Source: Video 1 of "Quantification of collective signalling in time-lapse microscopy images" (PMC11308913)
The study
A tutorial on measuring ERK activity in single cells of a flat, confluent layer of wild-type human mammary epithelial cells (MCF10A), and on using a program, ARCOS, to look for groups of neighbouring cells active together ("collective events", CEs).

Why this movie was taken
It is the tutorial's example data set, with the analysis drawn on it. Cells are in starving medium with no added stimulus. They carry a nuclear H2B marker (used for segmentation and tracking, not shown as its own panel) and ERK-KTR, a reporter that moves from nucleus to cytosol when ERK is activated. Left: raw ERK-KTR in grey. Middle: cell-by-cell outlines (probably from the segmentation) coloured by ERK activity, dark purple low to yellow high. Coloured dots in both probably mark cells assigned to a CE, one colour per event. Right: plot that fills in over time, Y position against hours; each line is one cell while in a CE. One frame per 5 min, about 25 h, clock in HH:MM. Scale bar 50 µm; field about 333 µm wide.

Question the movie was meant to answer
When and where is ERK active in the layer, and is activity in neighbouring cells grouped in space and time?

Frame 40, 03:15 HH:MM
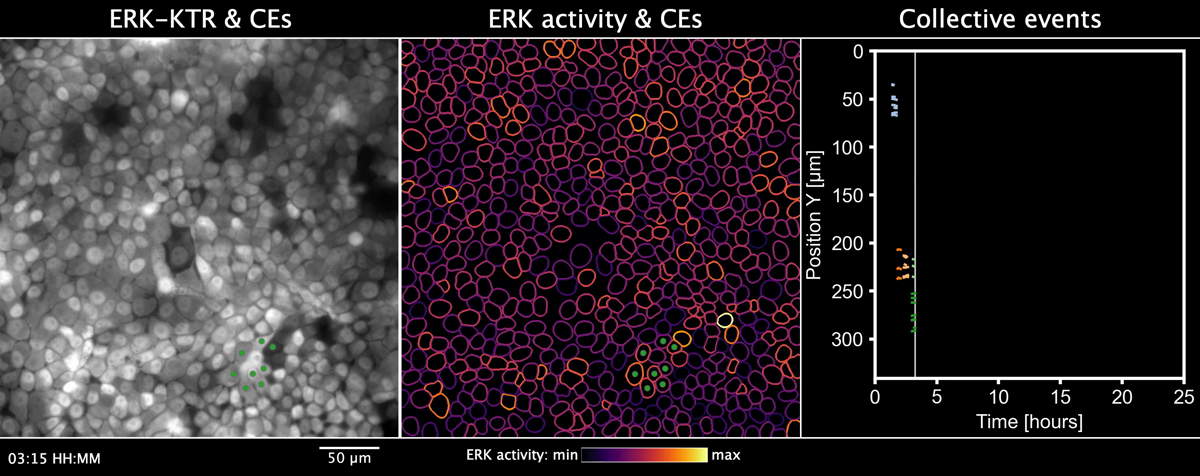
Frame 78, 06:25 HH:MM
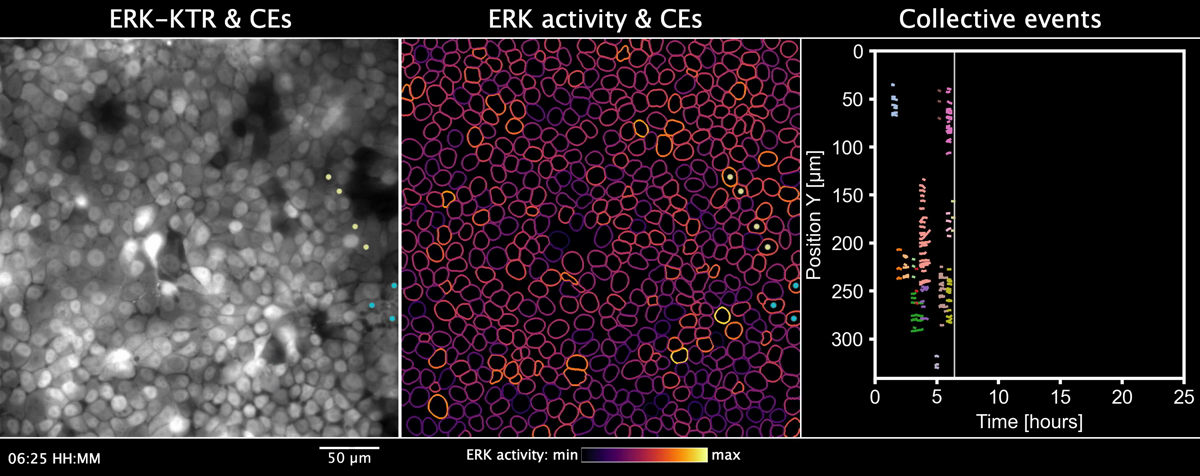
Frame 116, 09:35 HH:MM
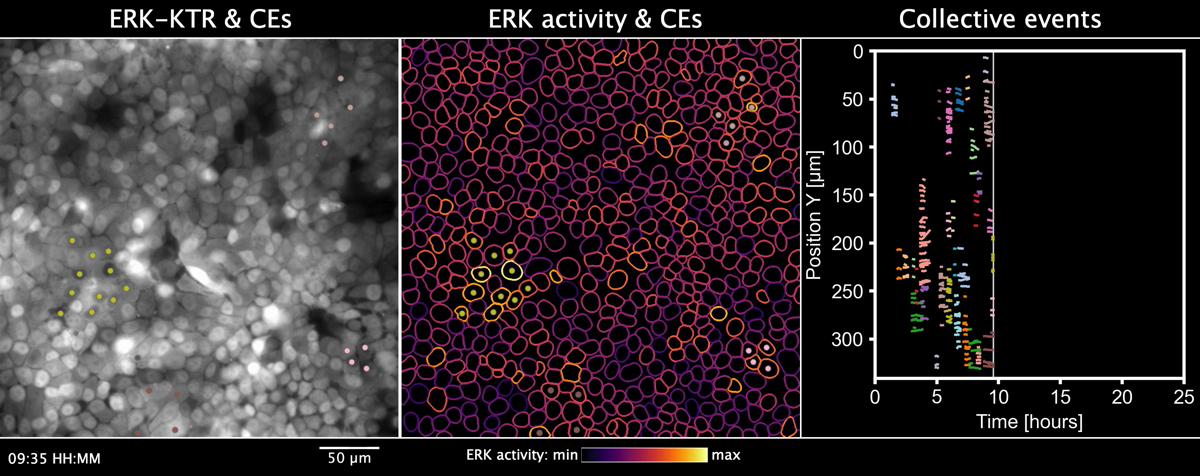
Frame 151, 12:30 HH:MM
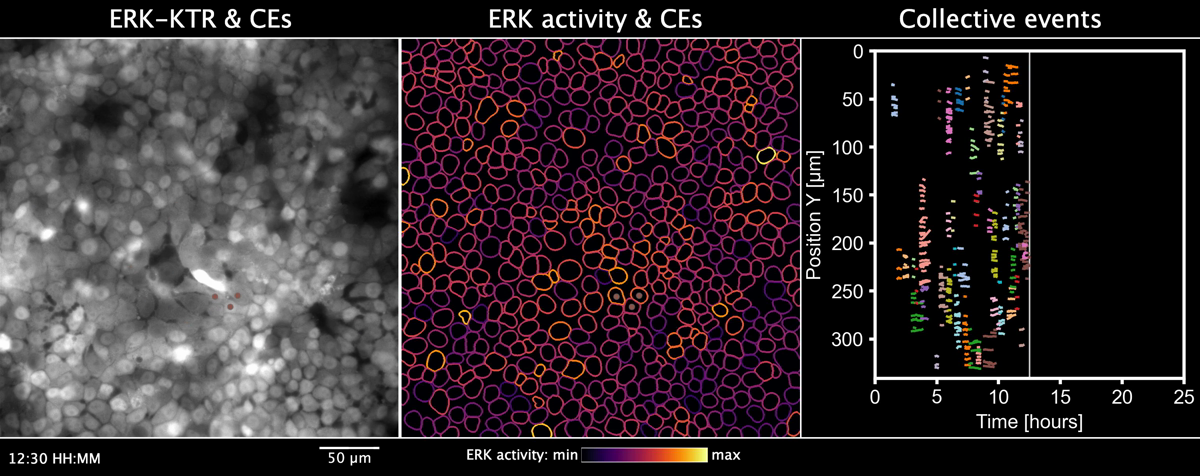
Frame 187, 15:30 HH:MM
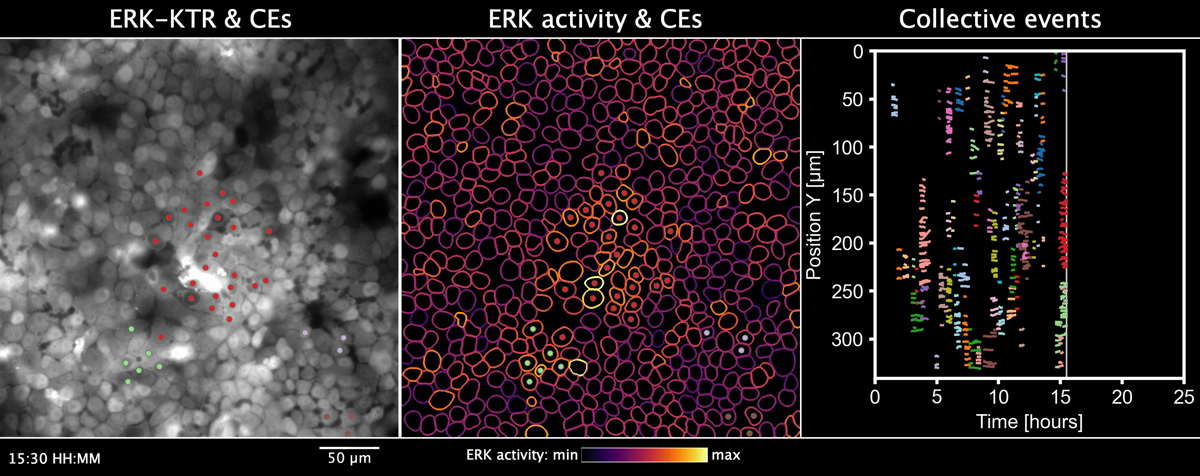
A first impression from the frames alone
Neighbours switch on ERK before the presumed dying cell visibly collapses. At four sites the frames put the neighbours' pulse first: 03:40 versus a compact body by 04:15, 12:15 versus lobing from 12:45 and fragments by 13:30, 14:55 versus a compact body by 16:00, and 16:50 versus a body by 17:20. Published work on MCF10A links death to ERK waves. The repeated order here suggests that the message leaves early in the death programme, or in a pre-death contraction, rather than at fragmentation. Another possibility is that neighbour activation helps expel an already weakened cell. Only bright cells give a visible collapse time, and death itself is unlabelled.

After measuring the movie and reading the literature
Neighbours respond as the bright cell starts changing
At 9 of 13 sites in one movie of a breast-cell sheet, neighbours switched on the signalling enzyme ERK within about five minutes of the first visible change in a presumed dying cell, and at most of these 25 to 60 minutes before it became a compact bright body.

The tests that would settle this cannot be run here: death, caspase activity and ligand release are unlabelled, frames are 5 min apart, and there is no second data set.

The first reader saw neighbours of four bright cells switch on ERK before those cells collapsed. Against the final compact body this holds at three of the four. Against the first visible change it holds at none.

At site 1 neighbours switch on at 03:40 (mean rise to 0.26) and the body appears at 04:00-04:05, but the cell that becomes this body brightens from 140 to 163 in the same frame. Site 4 contracts visibly at 16:50, the frame of its first neighbours. Site 3 behaves alike by eye and by bright area, though its patch brightness is no better than surrounding patches. Site 2 contradicts the claim: the event at 12:15 is a broad earlier one, and lobing at 12:40-12:45 precedes the local event at 12:50.

I added nine hand-picked bright bodies. Altogether, in 9 of 13 sites the cell changes in the same frame as, or one frame before, the main neighbour onset. Site 2 is shape-first but saturated. Site H is unclear. At J and K neighbours come 25-35 min before the cell changes, inside a long merged event; these count against my reading. Several other sites have single earlier onsets.

Brightening alone is not specific: 112 of 501 patches inside the waves also jumped. Dying cells ranked at or above 95% of these at 11 of 13 sites, and a lasting gain followed in 15 of 501 patches against 9 of 13 sites, although sites were chosen for being bright later.

Figs 2 and 3 of the paper appear to show site 1 during its event. The elongated cell still has an oval nucleus, which supports an early message. But a dense irregular H2B body lies beside it, so the sender could be the adjacent, already condensed cell.

The best reading is that neighbours respond around the onset of contraction, with compaction a late step. This supports "early rather than at fragmentation" and does not support neighbours generally leading the visible process. Cause is untested: release slightly before contraction, or a role of neighbours in later expulsion, remain open.

The nearest paper I opened reports neighbour ERK rising about 60 min before nuclear breakdown, near caspase activation, in fly epidermis. Studies in MCF10A and colon report death-linked waves. The primary MCF10A study was not accessible and may contain this timing. What remains is a modest new instance in one movie.

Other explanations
1) Neighbours lead and help expel a weakened cell. For: J and K (2 of 13), possibly H; the elongated cell's nucleus is still oval during the site 1 wave. Against: 9 of 13 with cell change in the same or earlier frame; J and K sit in a merged event that may have another source. No ERK block. 0.15.
2) Release before any visible change. For: reporter delay of minutes (established knowledge); small rise at f44 of site 1. Against: no clear lead over one frame at 9 of 13. 5-min sampling cannot decide. 0.3, overlapping with the best explanation.
3) Wrong source cell: an already condensed neighbour sends the message. For: dense H2B body beside the site 1 cell in Fig 3A. Against: radial onset and synchronous change of the elongated cell. H2B is absent from the movie, so untested elsewhere. 0.2.
4) Brightening is the neighbours' own reporter leaving nuclei. For: 112 of 501 nearby patches jump. Against: cell jump ranks at or above 0.95 at 11 of 13; later body. Weakens brightness at site 3 most.
5) Display or program effect: saturation and clipping of pulse starts. Accounts for the stated order at site 2.
6) Focus or illumination jump: against, 15 of 536 far patches.

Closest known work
Nearest: PMC11472926 (passages opened), fly larval epidermis: neighbours' ERK rises about 60 min before nuclear breakdown, around the start of caspase activation; caspase activation by light suffices. Same order against a late landmark; differs in organism and has caspase timing. Left as new: only that in MCF10A the onset coincides within a frame with the first visible change, at 9 of 13 sites of one movie.
PMC9499537 (passages opened), human colon: radial EGFR-dependent ERK waves as a cell is extruded and dies; no landmark alignment in passages read.
PMC7498266 (passages opened), MCF10A: spontaneous death "followed by" ERK waves.
PMC11308913 (opened), source.
Gagliardi 2021 (primary MCF10A study) and Valon 2021 were not found in search and not opened; they may report this timing.

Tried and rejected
First outline segmentation gave no output; redone in a check. Nuclear-loss detector gave 4 filtered candidates and did not recover all known sites; dropped. Blob scan gave 186 candidates; of the 36 scored, many have neighbour peaks no larger than random sites (control 90th percentile 0.114), so many bright bodies have no detectable neighbour pulse or are moving bright cells; not used as statistics. Site 1 width did not change clearly (11-14 px). Site 4 area threshold uninformative. Patch brightness at saturated sites 2 and 3 failed. Texture values are affected by dot masking. My first report omitted sites J and K, which were visible; they are now measured and count against the reading.

